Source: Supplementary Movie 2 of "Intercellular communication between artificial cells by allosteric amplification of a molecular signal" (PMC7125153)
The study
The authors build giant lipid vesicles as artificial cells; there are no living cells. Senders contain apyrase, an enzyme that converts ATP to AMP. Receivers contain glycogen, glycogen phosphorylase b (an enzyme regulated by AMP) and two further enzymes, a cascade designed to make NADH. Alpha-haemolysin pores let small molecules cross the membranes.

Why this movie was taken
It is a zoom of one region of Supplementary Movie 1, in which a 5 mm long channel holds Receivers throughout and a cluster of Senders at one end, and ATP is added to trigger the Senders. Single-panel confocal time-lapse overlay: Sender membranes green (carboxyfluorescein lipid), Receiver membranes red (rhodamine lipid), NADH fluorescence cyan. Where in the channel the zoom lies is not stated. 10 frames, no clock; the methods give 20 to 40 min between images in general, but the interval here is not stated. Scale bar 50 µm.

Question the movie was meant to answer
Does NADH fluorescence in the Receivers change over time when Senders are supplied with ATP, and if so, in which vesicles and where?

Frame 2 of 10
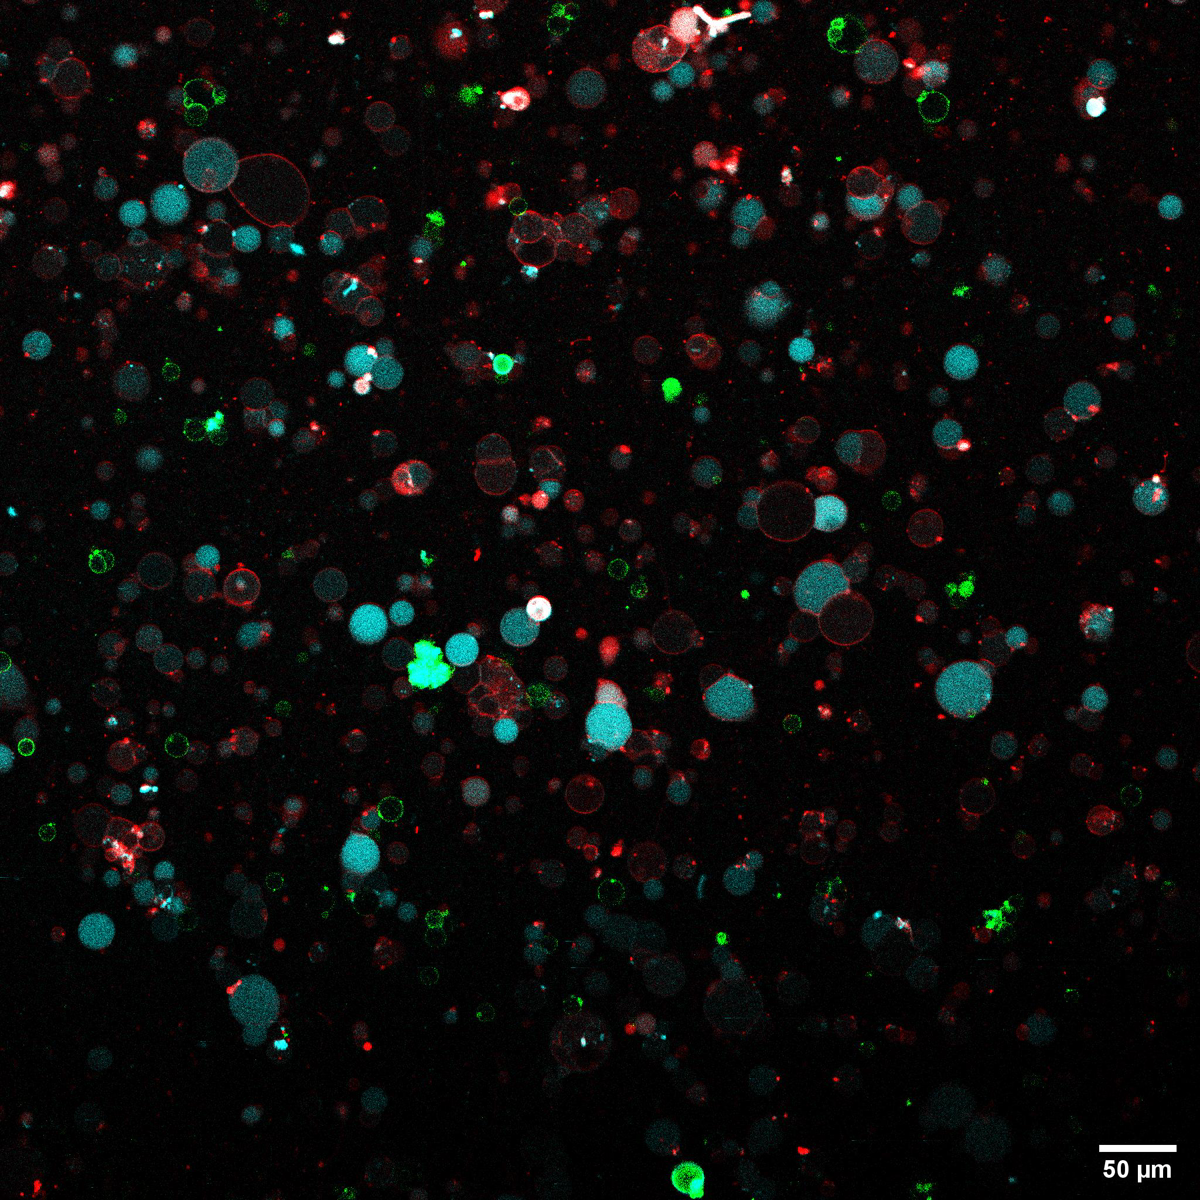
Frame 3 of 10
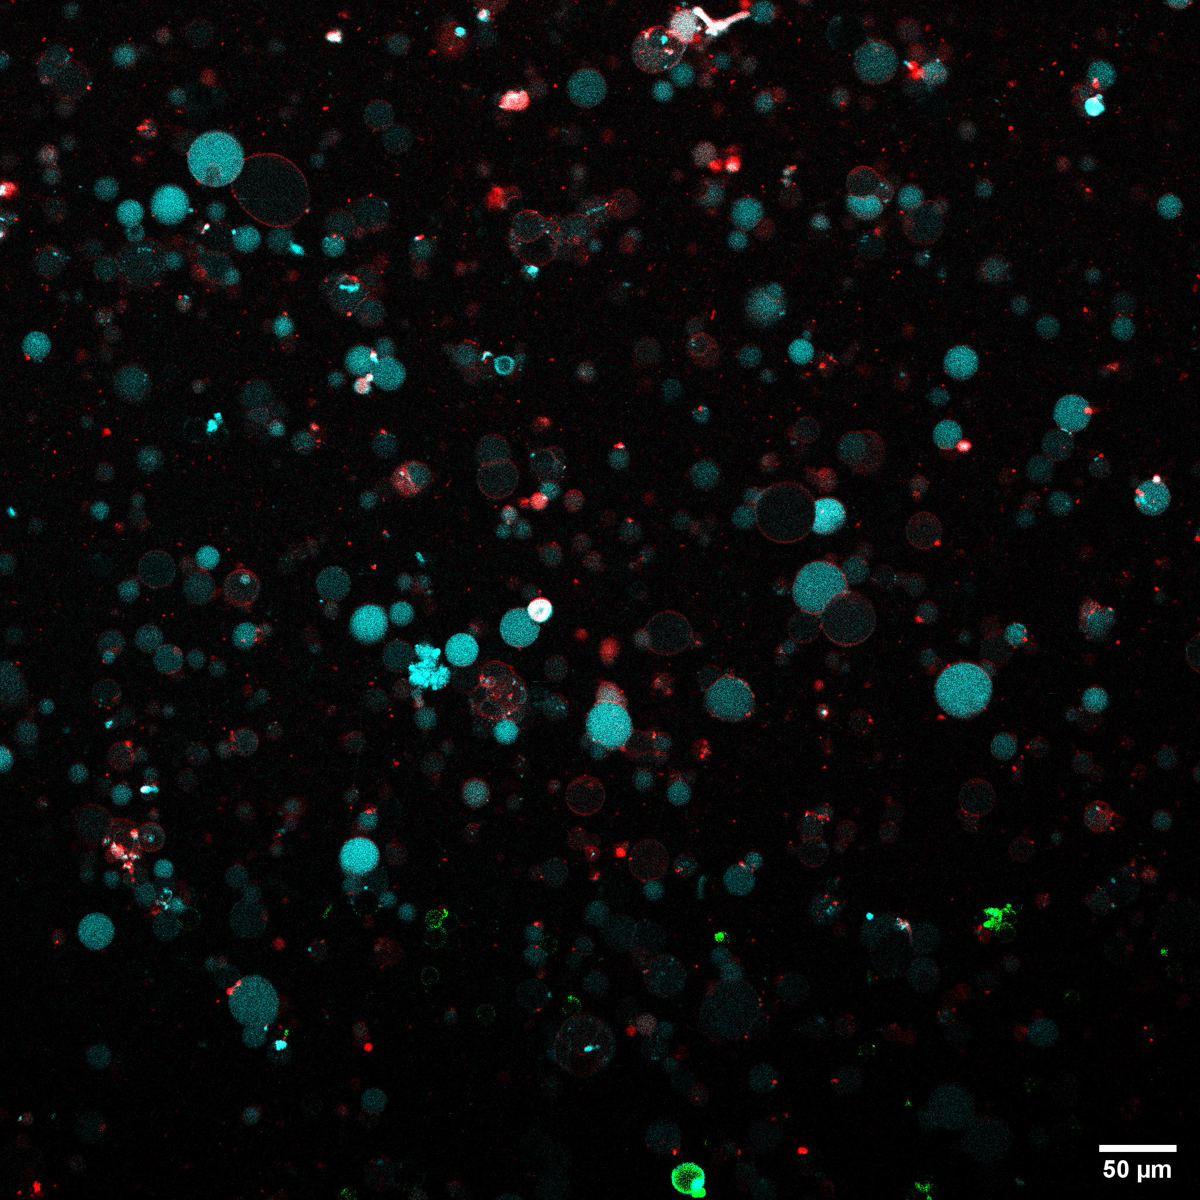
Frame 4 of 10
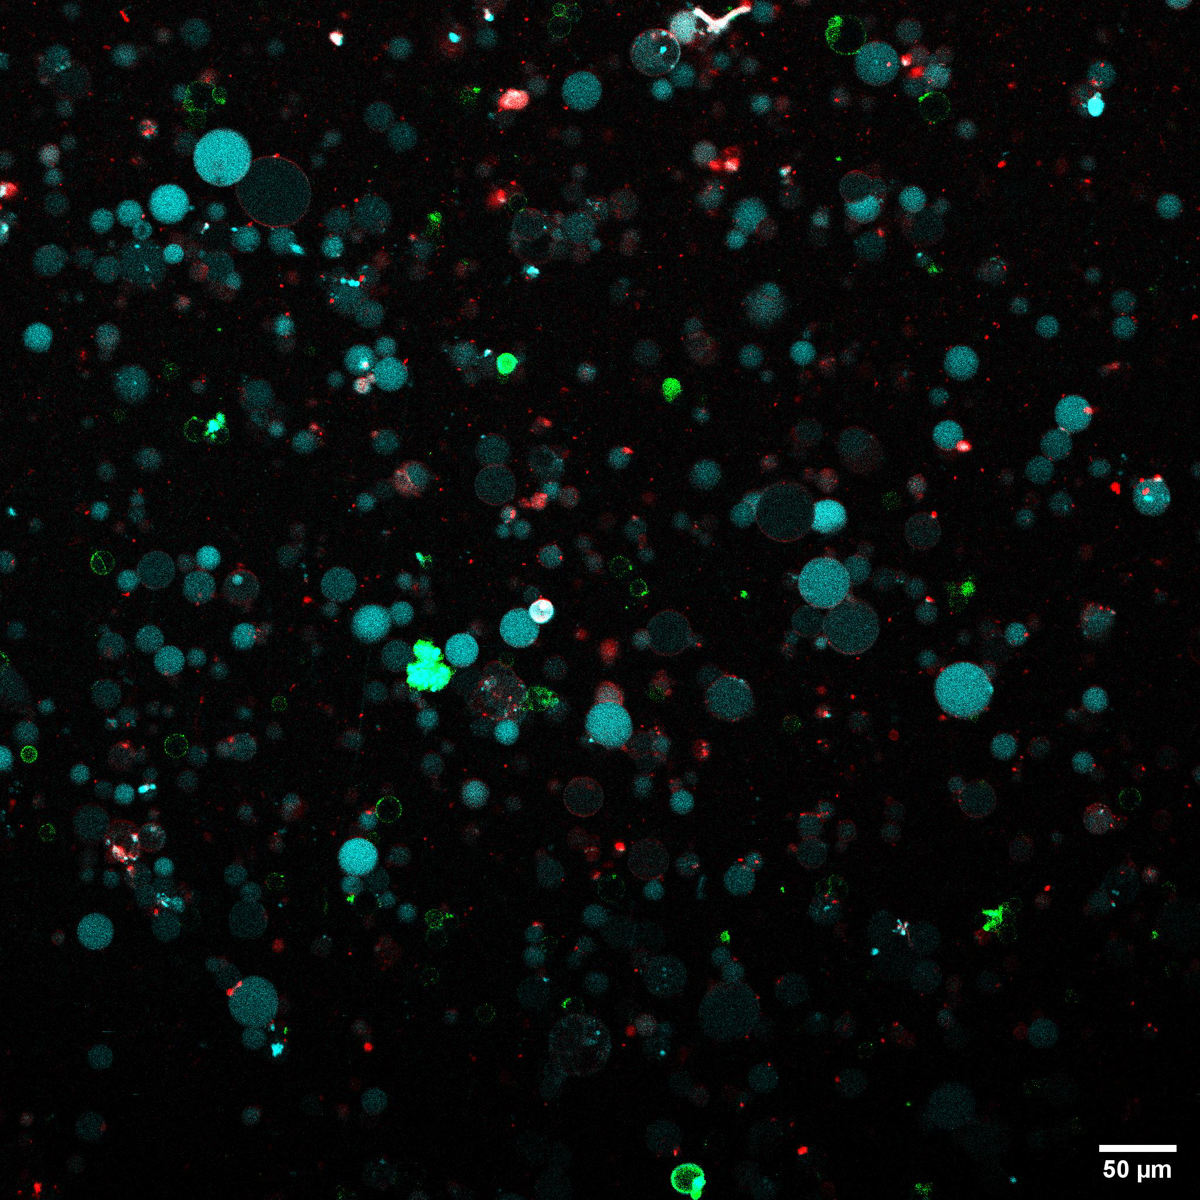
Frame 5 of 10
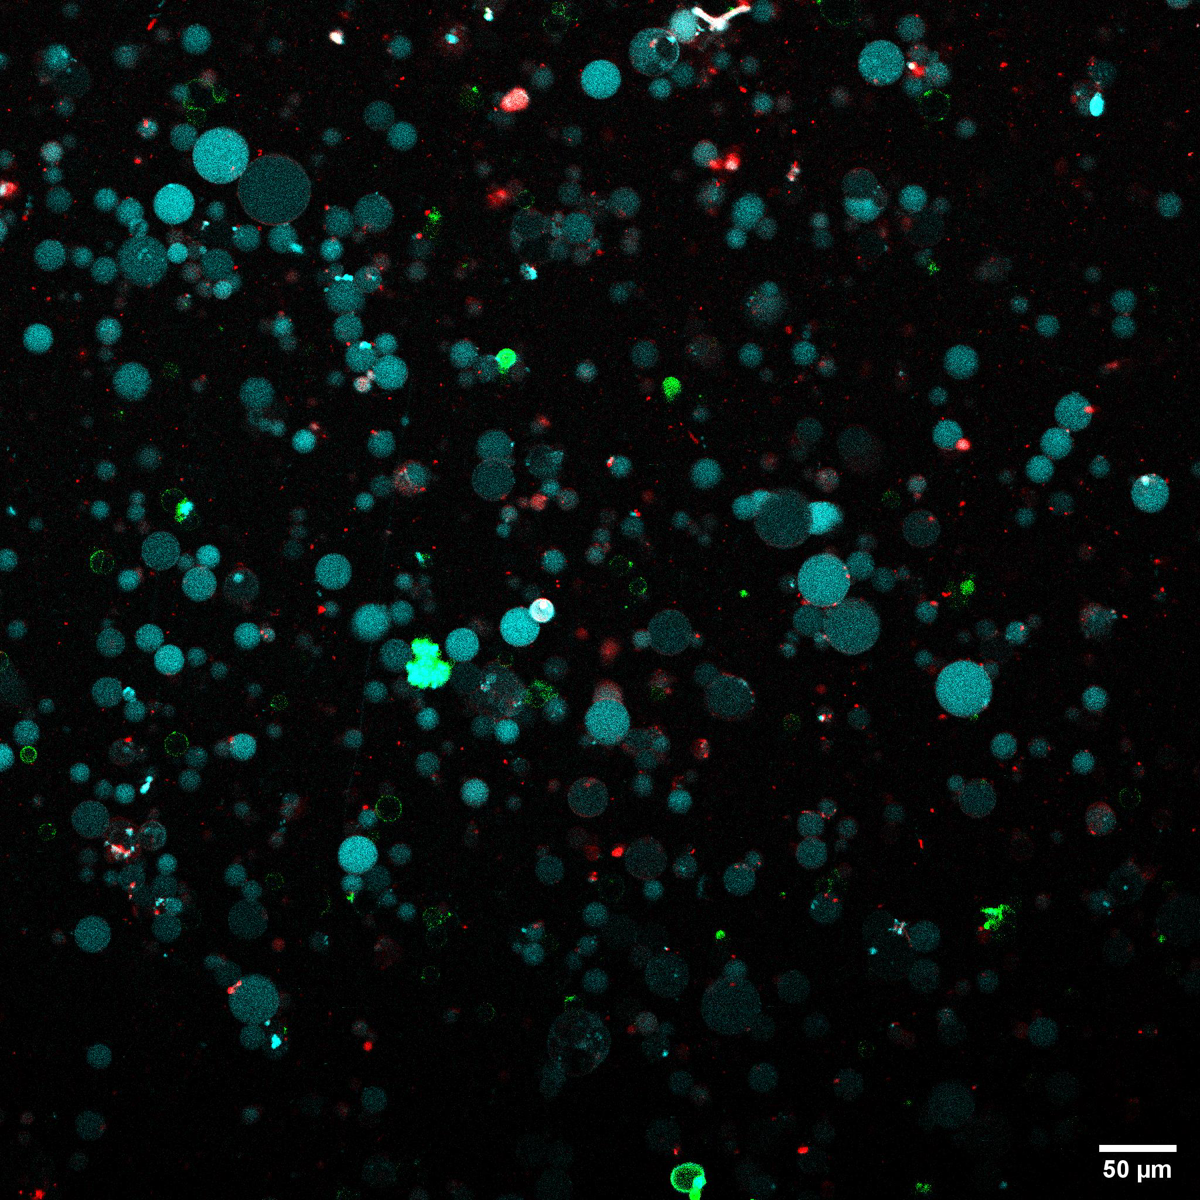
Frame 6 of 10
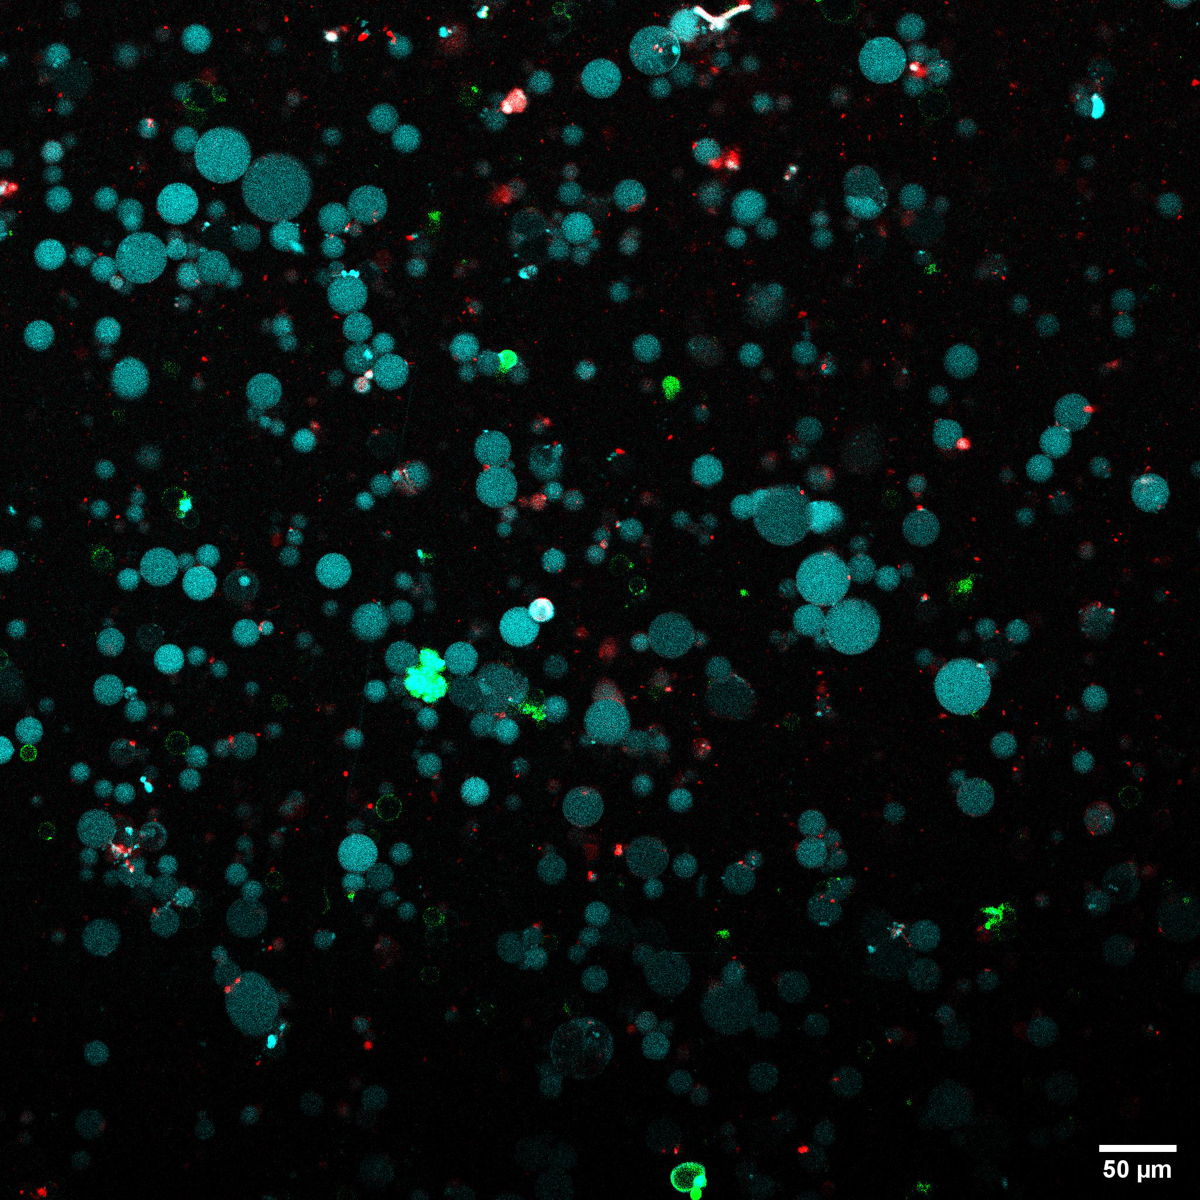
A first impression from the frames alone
A small inner compartment holds NADH signal while the lumen around it stays dark. Frames: this Receiver has a rhodamine outline in frames 1-2 and contains a small round body. From about frame 4 the body is distinctly bright in the NADH channel and stays in place to frame 10. The surrounding lumen remains nearly dark while adjacent Receivers fill. The notes do not discuss it. Inference: if the body is a nested vesicle, the outer lumen either lacks a working cascade or leaks faster than it makes NADH, while the inner one makes or keeps it. If the inner signal is an AMP response, AMP crossed two membranes, so the inner membrane would need a pore or another leak. That would be a multicompartment response in one artificial cell. A vesicle lying above or below the outer one, or a fluorescent aggregate inside it, are simpler alternatives.

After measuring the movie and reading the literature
Small inner vesicle lights up, its host stays dark
In one artificial cell that stays almost dark, a small body about 6.5 µm wide fills with NADH signal early and holds it, most likely because a working vesicle is trapped inside a larger one that does not respond; this was seen in a single cell.

What could not be tested comes first. There is no z-stack, no label on enzymes or pores, and no movie without AMP. Nesting is therefore inferred, and its mechanism is open. The whole finding rests on one Receiver, and 0 of 4 other movies gives a clear repeat.

Receivers are lipid vesicles loaded with a glycogen-to-NADH cascade; pores let small molecules in and NADH out. One Receiver, left of and above the bright clump, stays almost dark while a small round body in it lights up. This is real. The body's NADH signal goes from 101 in frame 2 to 194 in frame 6 and 163 in frame 10, while the lumen around it goes only from 24 to 33. The left neighbour rises from 28 to 181 and falls to 124.

Two details of the first report need changing. The body is already half bright in frame 2, and it does not stay put: it jumps up to 7.5 px between frames until frame 7, and 0 of 26 other tracked vesicles move as much overall. Its host hardly moves, and the body stays within the outline. It also carries rhodamine lipid. These favour a small vesicle floating inside a large one (about 80%) over a vesicle lying above it or an aggregate.

Why is the host dark? The Receiver filling lists no phosphate or AMP; 10 mM phosphate is added outside. If the body is a sealed nested vesicle, phosphate must have passed both membranes. The simplest account, untested, is a leaky host that lost or never trapped its enzymes. Whether the body answered AMP cannot be told: contaminating GPa works without AMP, and the body filled earlier than most Receivers.

Several measurements go against a broader claim. Of four nested pairs measured in Movies 2 and 3, only this one has a persistently brighter inner body; two have dimmer cores and one shows no excess. A Movie 4 look-alike appears abruptly at full brightness and its host then fills, so it may have drifted into view. The body's appearance between frames 1 and 2 could also include a move into focus.

The paper does not report this in the parts read, and Fig. 5 and Suppl. Figs. 17-18 do not resolve it. Supplementary Note 3 invokes variable pores, leaky subpopulations and multilamellar vesicles. The nearest published work opened is a designed vesicle-in-vesicle reactor. What is left as new is one accidental case, of modest interest.

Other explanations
1. Separate vesicle above or below the host (~12%). For: single plane, no z-stack; large steps stop after frame 7; the Movie 4 look-alike appears abruptly, as a drifting vesicle would. Against: confined wandering within a stationary host, shared focus, geometry.
2. Fluorescent aggregate in the lumen (~5%). For: mobile bright specks exist inside other hosts, e.g. near (665,45) and (585,1040). Against: round, near-steady area, smooth rise 101 to 194 then fall to 163.
3. Condensed droplet that collects NADH or glycogen (~3%). For: round and bright in a dim lumen. Against: carries rhodamine lipid; not seen in the other Receivers inspected.
4. Within nesting: host dark because AMP or phosphate did not enter it (~10-20%). Against: the inner compartment is supplied through the host.
5. Display scaling or focus change. Against: almost no saturation, body and lumen measured in the same frames, steady body area. A focus contribution to the first rise (frames 1-2) is not excluded.

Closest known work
Nearest opened: PMC5854585, Hindley 2018 (passages): vesicles-in-vesicles made by phase transfer, with an enzyme reaction controlled by pores in the inner membrane. Same: nested lipid compartments segregate an enzyme reaction. Differs: designed, ~200 nm inner vesicles, UV trigger, and the outer lumen lights up. Left as new: one accidental nested Receiver in which the inner compartment shows NADH and the outer does not.
PMC7125153 (source, opened): attributes heterogeneity to permeability and multilamellarity; does not separate inner and outer lumens.
PMC10144487 (opened, passages): review; nested multilamellar structures are likely to cause defects in sensing external stimuli; describes designed nested vesicles.
PMC8446550 (opened, passages): review of nested multicompartment synthetic cells; no αHL or NADH case in the passages returned.
PMC6856842 (opened, passages): inverted-emulsion method with αHL leakage; no nested response found.
PMC4770187 and PMC4021875: abstracts only.

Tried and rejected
Constant-brightness aggregate: rejected by the rise and fall. First motion control: the tracker could jump to neighbours and placed the body only at the 79th percentile for median step; replaced by an area-checked control.
Movie 4 as a repeat: I first scored it a match by eye. The trace speaks against it: 49 to 217 in one frame, then flat at 207-227 while the host fills; from about frame 17 the disc is no better than the same peak search gives in frames 8-11 without a disc.
General rule that inner compartments respond better: rejected. Of four hand-picked pairs measured in Movies 2 and 3, only the target (1 of 4) has a persistently brighter inner body. At (215,165) frame 3 the inner vesicle is dimmer (81-102 vs ~115-150); at (545,463) frames 8-10 the core is dimmer (94, 81, 91 vs 120, 146, 131); at Movie 3 (262,598) frames 3-6 there is no excess (10-14 vs 11-17).
Low fraction of dark traces (6% with max <=45): not used, because detection favoured bright vesicles.

